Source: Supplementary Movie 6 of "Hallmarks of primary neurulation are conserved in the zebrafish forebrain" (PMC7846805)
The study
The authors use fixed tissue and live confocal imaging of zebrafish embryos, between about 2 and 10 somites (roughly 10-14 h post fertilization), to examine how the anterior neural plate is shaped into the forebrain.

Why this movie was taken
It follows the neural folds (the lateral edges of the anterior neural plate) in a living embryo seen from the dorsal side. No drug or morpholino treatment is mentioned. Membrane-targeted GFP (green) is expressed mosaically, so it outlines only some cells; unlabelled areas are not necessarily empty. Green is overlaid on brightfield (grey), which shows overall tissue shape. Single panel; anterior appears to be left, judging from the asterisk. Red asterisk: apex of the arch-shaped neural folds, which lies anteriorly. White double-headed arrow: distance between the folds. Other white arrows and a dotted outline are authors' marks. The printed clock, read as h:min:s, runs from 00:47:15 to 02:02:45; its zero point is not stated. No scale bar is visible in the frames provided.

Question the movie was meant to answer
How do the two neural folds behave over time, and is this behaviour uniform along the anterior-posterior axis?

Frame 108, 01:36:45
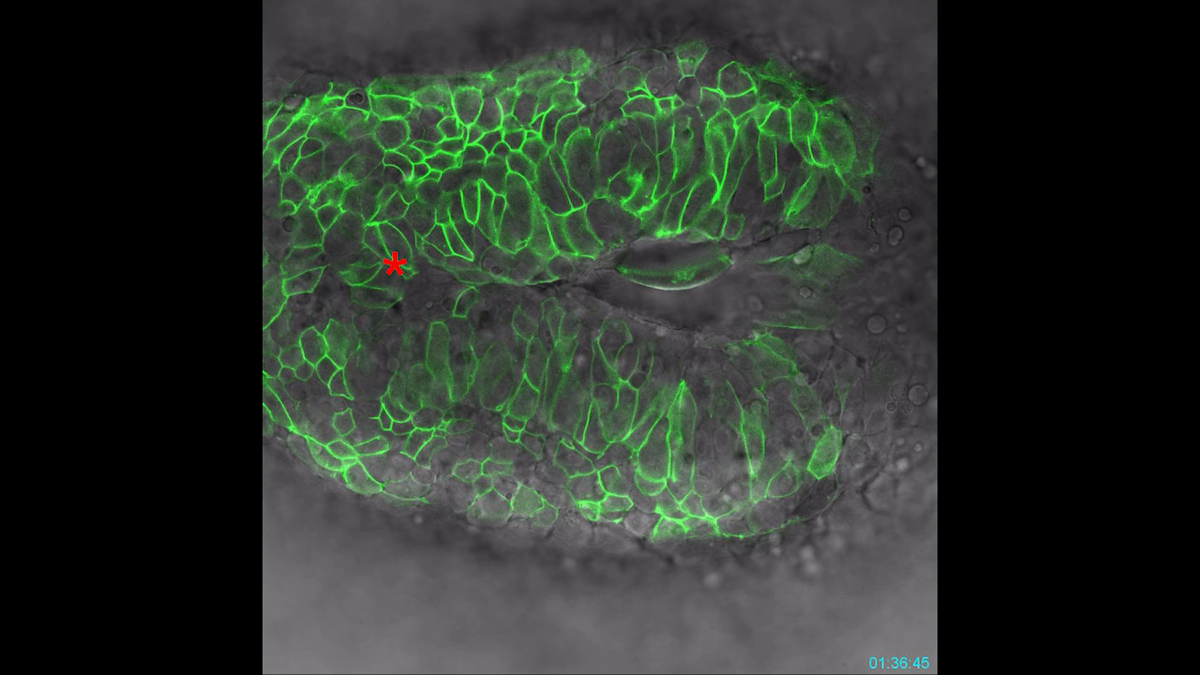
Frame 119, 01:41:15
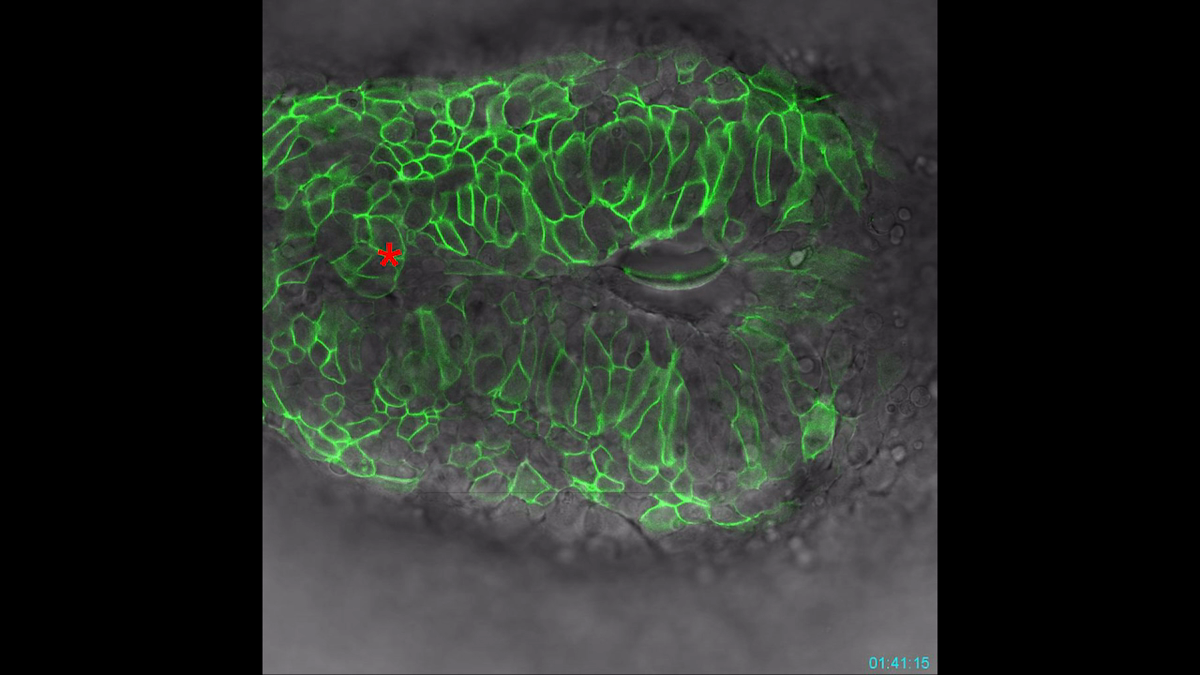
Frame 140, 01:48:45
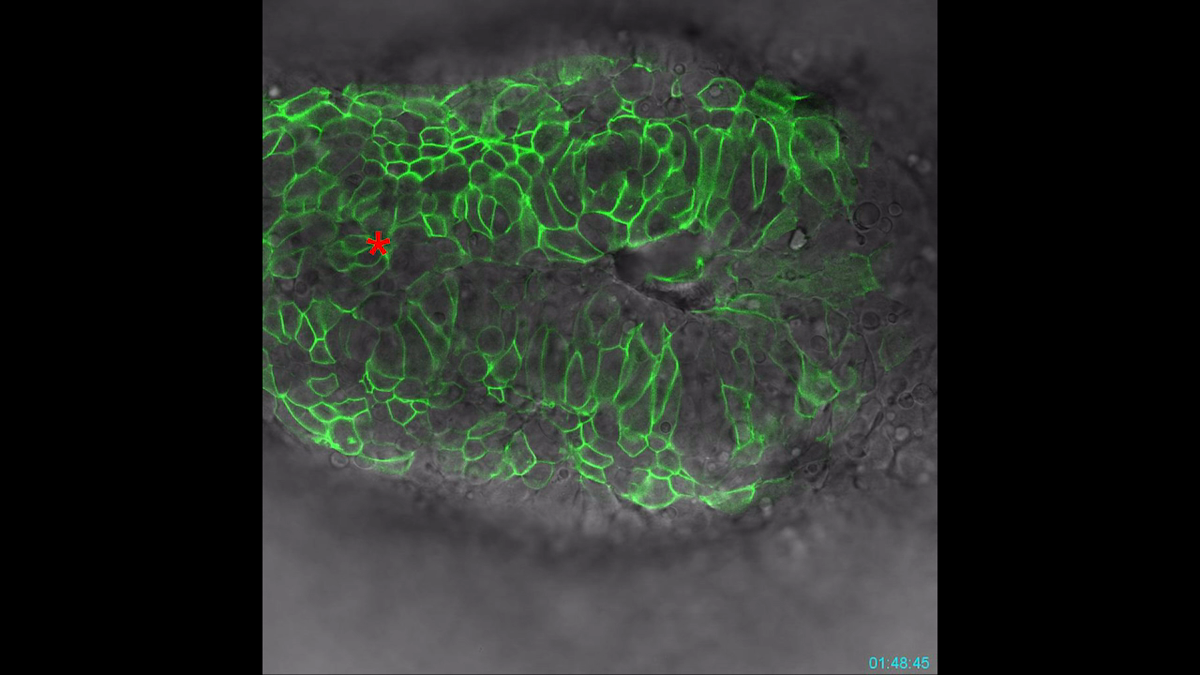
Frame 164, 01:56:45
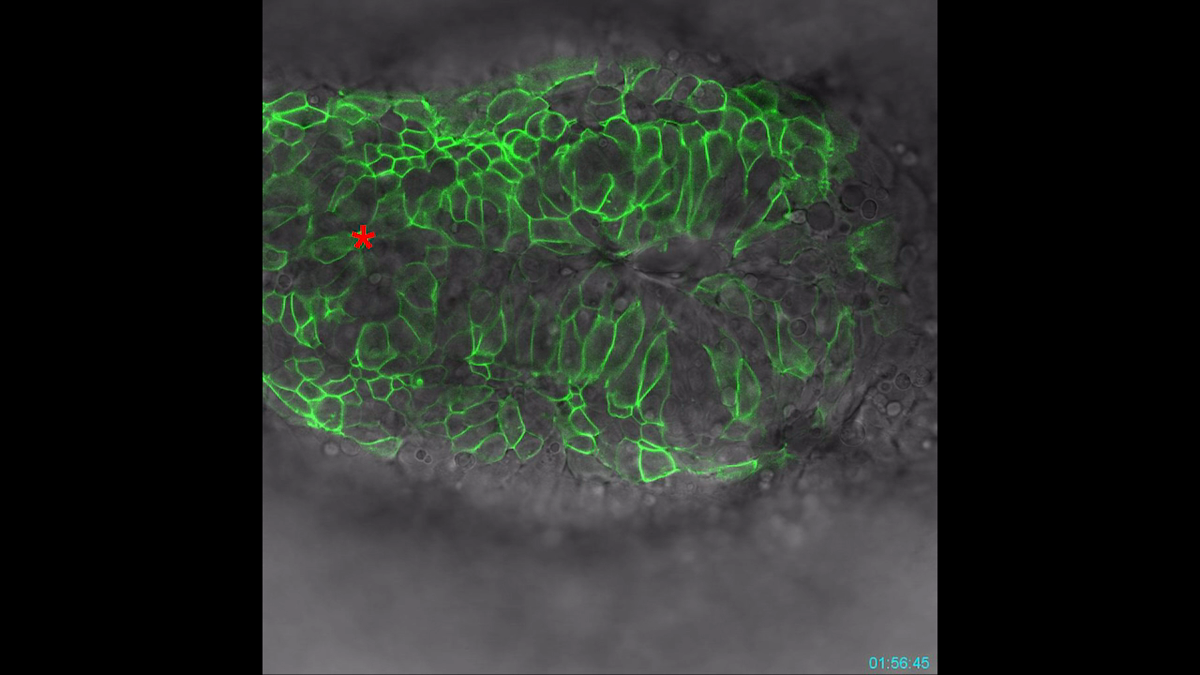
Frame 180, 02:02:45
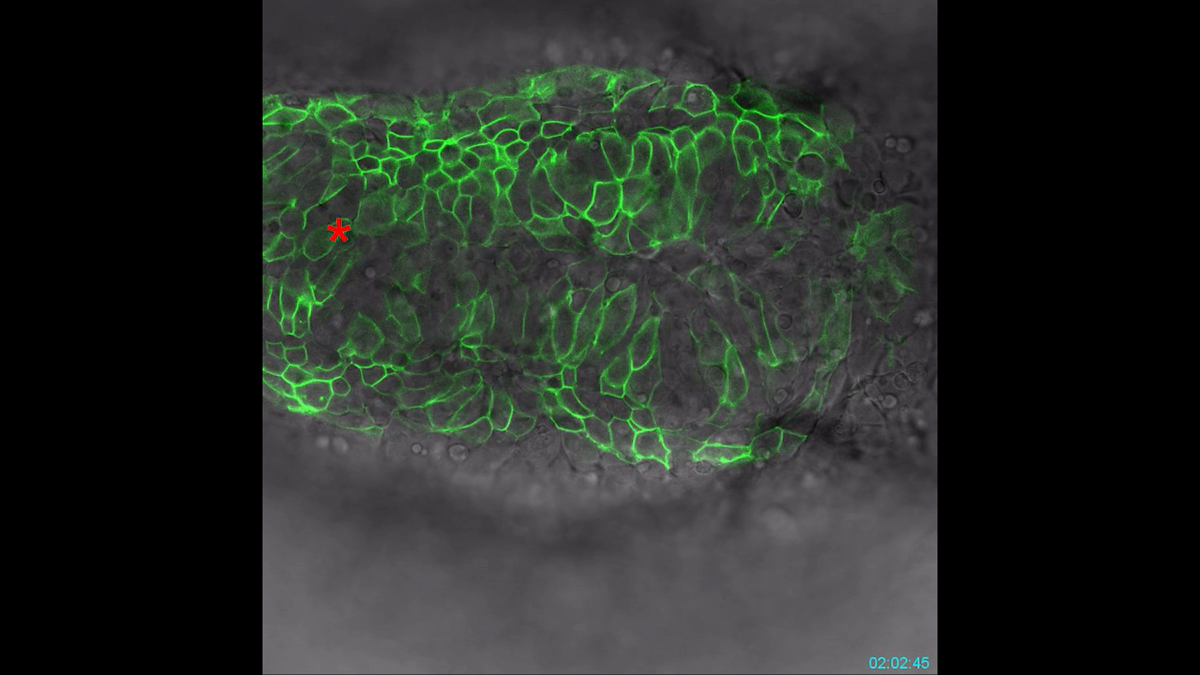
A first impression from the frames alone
The folds close from two sites around an eye-shaped opening, and the middle closes last. Frames: the wide arch first shuts backward from the apex. A waist then forms farther back, enclosing an eye-shaped opening. The two authors' outlines in frames 144 and 174 show both corners moving inward, and only a faint slit remains in frame 180. Established: a similar two-point zippering opening is reported in other live imaging of zebrafish forebrain (PMC10659374), and multiple closure sites are familiar from amniotes. Inference: closure is non-uniform along the anterior-posterior axis, and the rear point is probably a separate closure initiation rather than the end of one zipper. This resembles primary neurulation more than uniform keel formation.

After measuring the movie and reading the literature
Zebrafish forebrain folds close around an eye-shaped gap
In one living zebrafish embryo the edges of the future forebrain meet at the front and leave an eye-shaped gap that closes last, as the source paper reports, although this movie does not itself show the edges touching at the gap's rear end.

First, what this movie does not show: the neural folds touching at the rear site when it is marked. At frame 128, in the single embryo filmed, the gap there is about 50 px wide and filled by broad, flat, faint GFP cells. They enter the plane from about frame 102, stay until about 152 and are gone from there by 158. I infer they are enveloping layer; no marker proves it. The decisive test, a z-stack with neural and periderm markers, is not available.

The rest of the observation is real. The folds meet just behind the front apex, leaving a wedge. By frame 104 the groove has a waist: the smooth gap is 66 px at x=680, 24 px at x=800 and 114 px at x=880, against an open wedge everywhere in frame 60. The flat cells exaggerate this waist, and the authors' own curves in frames 110-112 leave it about 30 px open. The opening in front then shrinks: the authors' outlines are 114, 80 and 47 px long in frames 144, 160 and 174, and a small dim residue remains in frame 180. So the middle does close last.

'Both corners move inward' needs a correction. The tissue slides left by 11-19 px near the front corner and 11-31 px near the rear. Against neighbouring cells the front corner advances about 47-55 px and the rear corner only 0-20 px. This relies on drawn outlines in one embryo, with weak tracking at one rear patch.

A separate rear initiation is therefore plausible for this embryo (about 65%), supported by groove remaining open on both sides of the waist, but not demonstrated. Mechanism and cause are untested.

The source paper already makes the claim: C1, a second initiation site C2, an eye-shaped opening and zippering from both ends, labelled in Fig. 8a on the same embryo and in the movie's title. The paper gives n = 2. Figs. 2 and 5 do not show it. None of five other movies opened has this view at this stage.

The nearest other paper, PMC10659374, finds the opening in 30 of 30 controls, reports an earlier posterior pinch point and predominantly front-to-back closure, and notes that periderm bridges the gap. That anticipates both my corrections in general terms; only their measurement in this embryo is left. The likeness to amniote neurulation is the source paper's own thesis.

Verdict: shape and order confirmed, rear contact unshown, already published; low interest.

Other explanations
1. The rear corner as drawn at frame 128 is partly flat enveloping-layer (periderm) cells crossing the focal plane, with the neural edges meeting later. For: broad faint flat cells fill the gap in frames 105-152, then small deeper cells appear; PMC10659374 says the periderm bridges the gap and that this can be seen in a time-lapse of the source study; Movie 3 shows a strand over the open groove. Against: no marker identifies the cells, and the folds do converge there in the kymographs. About 65% as a contributor. About 15% that it wholly creates the rear corner.
2. One front-to-back zipper without a separate rear site. For: the front does most of the moving. Against: the waist exists while the gap in front of it is about 50 px wide, and the independent series. About 15%.
3. Drift or oblique section alone. For: drift of 11-31 px and a shifting plane. Against: the outlined length falls by 67 px, more than the differential drift of about 20 px. About 5%.

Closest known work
PMC7846805 (opened): the source, same embryo and same claim; nothing in the finding is left as new.
PMC10659374 (opened): same opening in 30 of 30 controls; adds that a more posterior groove pinches off and zippers first, that the eye closes predominantly front to back, and that periderm spans the gap. It covers in general terms both my drift-corrected asymmetry and the flat-cell caveat. What is left is only their measurement in this one embryo.
PMC8126771 (opened): mouse hindbrain neuropore, a gap between two closure points closing faster rostrally; different region and species.
PMC7614165, PMC7008250, PMC2214732: search listings only, not opened.

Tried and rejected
Texture segmentation of the opening after frame 121: fails because a GFP cell lies in the gap. Midline kymograph alone: the rear corner is not sharp, so rear motion rests on authors' outlines and eye checks. A lower-rear patch tracks poorly (down to 0.59). Other movies as replicates: wrong view or stage. My first reading, that the whole observation was confirmed, was narrowed after closer views of the rear site.

